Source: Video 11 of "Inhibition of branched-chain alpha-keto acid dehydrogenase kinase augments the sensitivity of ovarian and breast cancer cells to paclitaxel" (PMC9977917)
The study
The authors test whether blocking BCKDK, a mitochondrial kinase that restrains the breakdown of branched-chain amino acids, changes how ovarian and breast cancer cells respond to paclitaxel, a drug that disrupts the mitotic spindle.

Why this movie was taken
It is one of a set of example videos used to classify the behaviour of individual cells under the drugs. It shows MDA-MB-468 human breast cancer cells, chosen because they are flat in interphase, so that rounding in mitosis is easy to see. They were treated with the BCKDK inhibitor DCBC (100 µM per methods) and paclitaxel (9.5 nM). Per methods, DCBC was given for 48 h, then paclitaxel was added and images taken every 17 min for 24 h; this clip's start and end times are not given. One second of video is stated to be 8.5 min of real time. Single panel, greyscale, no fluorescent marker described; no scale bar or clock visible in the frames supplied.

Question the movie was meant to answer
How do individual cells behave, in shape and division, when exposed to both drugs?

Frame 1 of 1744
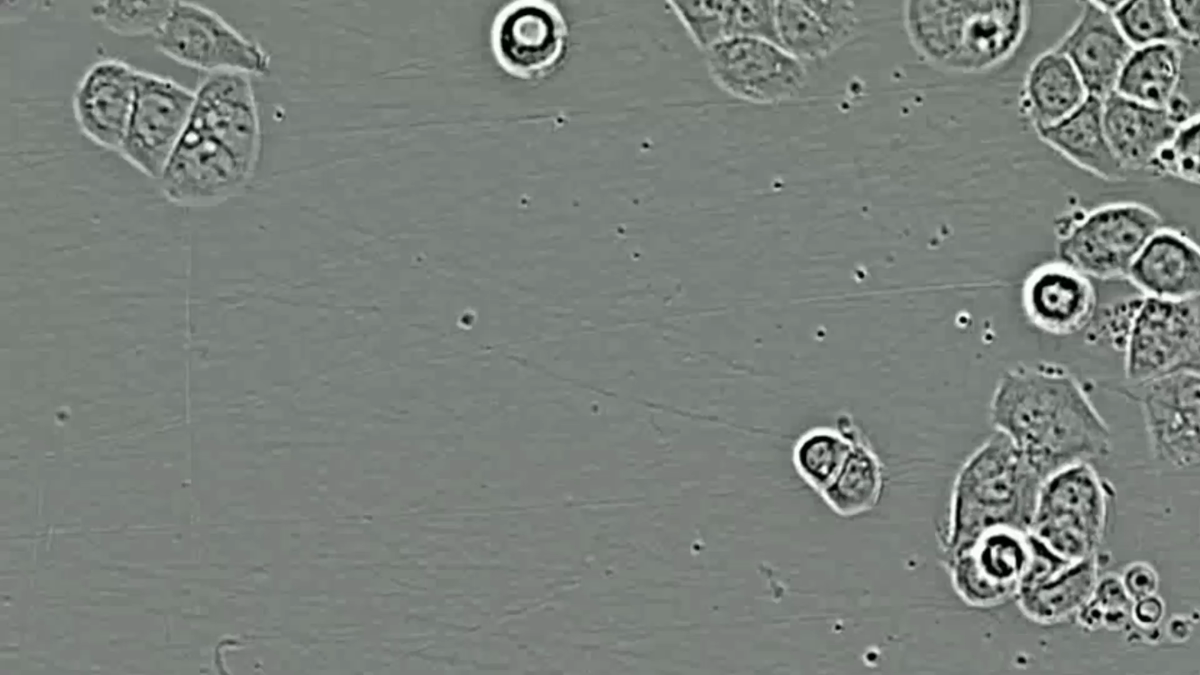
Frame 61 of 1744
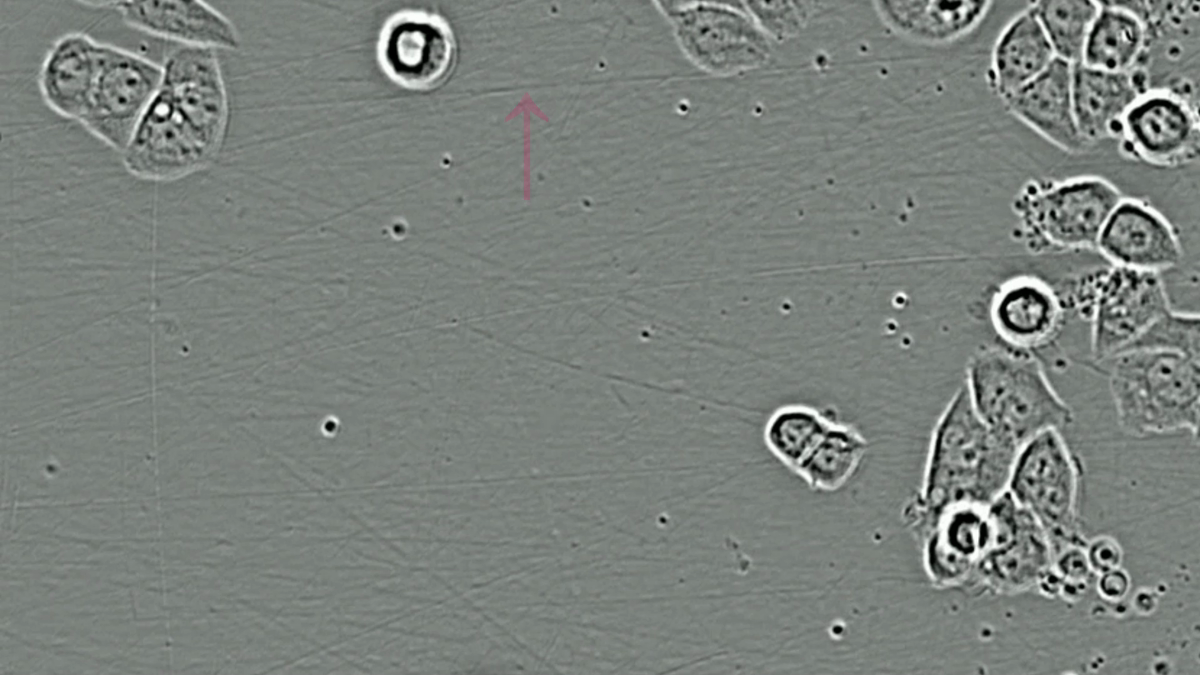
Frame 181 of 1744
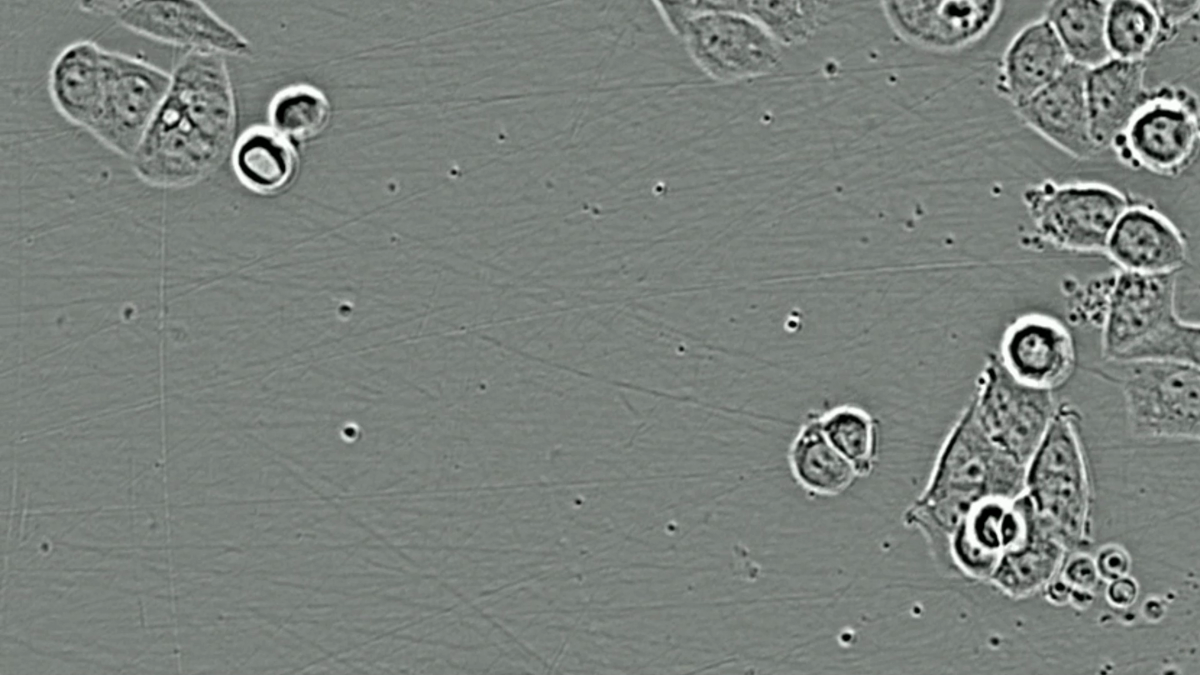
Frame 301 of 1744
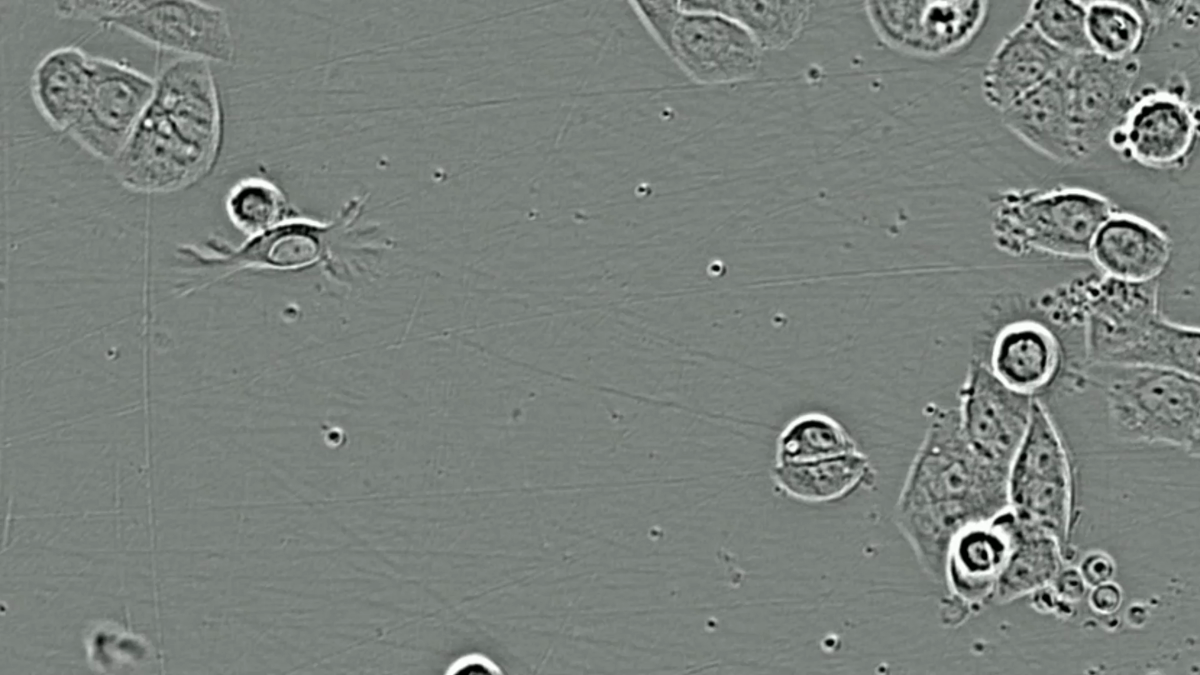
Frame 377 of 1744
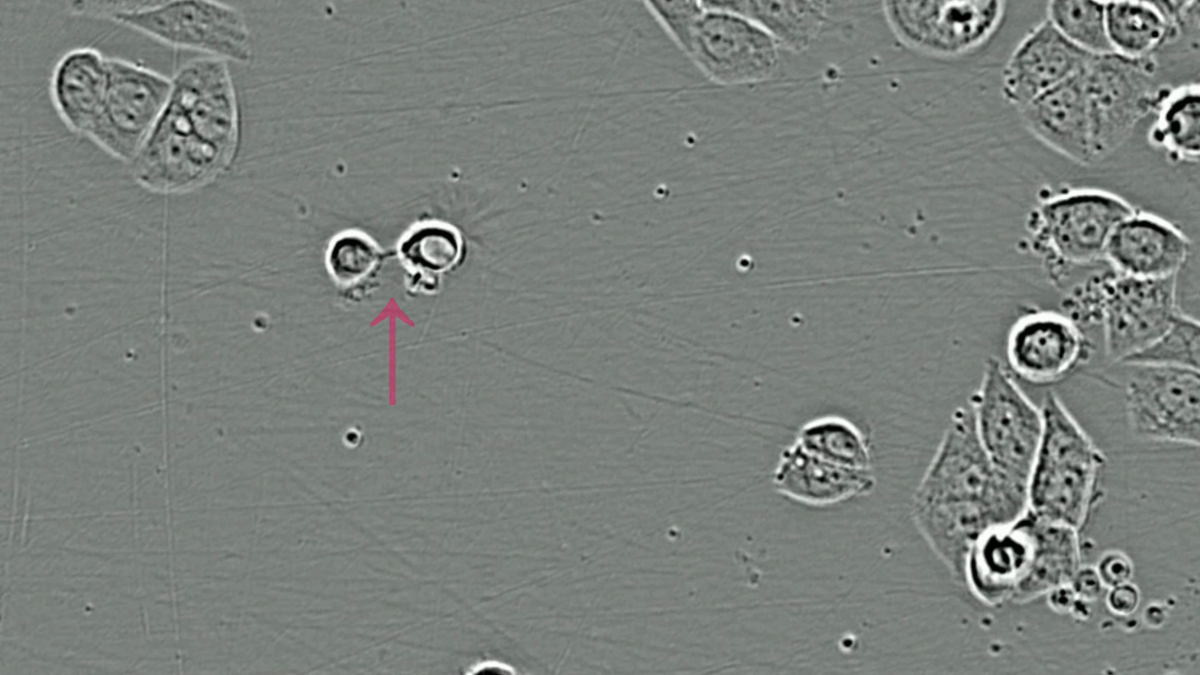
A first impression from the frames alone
A bright smooth body without a nucleolus-like spot exists before division and goes to one daughter. The frames show a smooth bright body in the round parent (1-150), then in only one of the two cells (181-647). It is round when the cell is round and oval when the cell stretches. Most interphase nuclei in this field show dark nucleolus-like spots, and this body shows none. Mid-mitotic cells normally have no intact nucleus. Inference: it may be a large fluid vacuole inherited by one daughter, or a nucleus that never broke down, in which case the event was not an ordinary division. A third, speculative option is that the round 'parent' was a cell-in-cell pair that came apart, which would also conserve total volume.

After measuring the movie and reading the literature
A supposed aborted division may be two cells
In the one breast cancer cell clip shown as a division that reverses, the rounded 'mother' already holds what looks like an intact nucleus beside a second grainy body, and the cell left at the end is only as big as the smaller partner, so this one event may be a moving cell that carried and dropped another cell rather than a division undone.

First, what is missing: there is no DNA, membrane or lineage marker, exposures are 17 min apart, and this is one event. Whether the round 'parent' was one cell or two cannot be proved here.

The body itself is real. It is visible in 11 of 11 exposures, first in the round parent and then only in the larger of the two cells. Its cross-section in rounded cells stays between about 600 and 820 px. The small partner has nothing like it.

What is it? In 3 of 3 spread exposures it is the only nucleus-like oval in the cell, and at frame 310 it holds a dark dot. Rounded neighbours have dark-ringed interiors of similar size. I read it as an intact nucleus. Against this, it lacks the bold nucleoli of the comparison views in a check, although a wider measurement at 310 overlapped its neighbours. A vacuole stays possible.

A nucleus intact before the split argues against an ordinary mitotic division. In 3 of 3 parent exposures a separate grainy compartment already sits beside the body. The parent moves 88 and 156 px per exposure, against 4-32 px for one control rounded cell, though later carrier steps of 32-48 px overlap that range. The cell left at the end has about one third to one half of the parent's volume, the look of the small partner, and moves 1-21 px per exposure. Re-merging should have restored the parent's size.

The account I favour, at about 60%, is a mobile cell that carried a smaller one, separated from it and left the field. The departure is inferred: no exposure catches it at the edge. Summed volumes of the pair are close to the parent, and a thin bridge appears at 370, both of which a late division of a cell that had slipped from mitosis would also give (about 30%). Inside, above or beside cannot be told apart.

The paper labels the clip reversed cytokinesis and plots that class as rare for this line and treatment; the text and figures I saw do not mention the body. The nearest paper opened, PMC5505699, shows paclitaxel promoting cell-in-cell formation in other lines, so a two-cell reading is biologically ordinary. Screening found no counterpart in 4 other MDA-MB-468 movies, weakly. The result is a caution about this one example clip, and says nothing about the paper's other counted cells.

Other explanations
1. Late cytokinesis of a cell that had slipped from mitosis with re-formed nuclei (about 30%). For: bridge at 370, additive volumes, drug context. Against: two compartments before any furrow, a motile parent. The grainy compartment could be a second nucleus of one cell, so this is not excluded.

2. Fluid vacuole passed to one cell (about 20% for the body's identity; compatible with either history). For: bright, smooth, sharp rim, few spots. Against: no other nucleus visible in the spread cell, steady size, dot at 310.

3. Ordinary mitosis with the body a nucleus formed after exit (under 5%): the body is there from frame 1, three exposures before the split.

4. Lens or focus artefact (under 5%): size and outline persist in round and spread cells, though brightness itself varies with rounding and is partly optical.

5. Reversed cytokinesis, the authors' label (about 5-10%): the final cell has a third to a half of the parent's volume, keeps the small partner's texture and shows no smooth body. Loss of volume or rapid compaction after fusion is not formally excluded.

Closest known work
PMC5505699 (passages opened) is the nearest: paclitaxel promotes mitotic rounding and cell-in-cell formation in adherent 16HBE and in MCF-7. Same drug; it shows entry and mostly death of inner cells, with markers, in other lines. The passages read do not describe a pair coming apart and being scored as reversed division. What is left as new is one unmarked event in MDA-MB-468 that may be such a pair.

PMC9977917 (source; passages opened): same clip, read as reversed cytokinesis.

Titles and abstracts only: PMC7893169 (slippage under paclitaxel); PMC3409234 (engulfment by LIP-expressing breast cancer cells); PMC9957731 (giant-cell divisions). Other searches gave nothing closer.

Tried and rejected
A first movie-wide detector gave no output; a faster one found the known target and other ring-bounded interiors. It also picks up many non-target hits, so its absence elsewhere is weak. Halo segmentation merged touching cells and was replaced by a radial dark-rim measure, imperfect on the shaded side (0.53-0.99 of rays accepted). Nucleolus contrast by wider ellipse overlapped neighbours, so the spot-poor claim was narrowed. Looked for the carrier re-entering: the cell at the bottom edge at 1570-1690 has a grainy texture, no identity claimed. Elongated mobile cells in MOESM11 lack the smooth body.

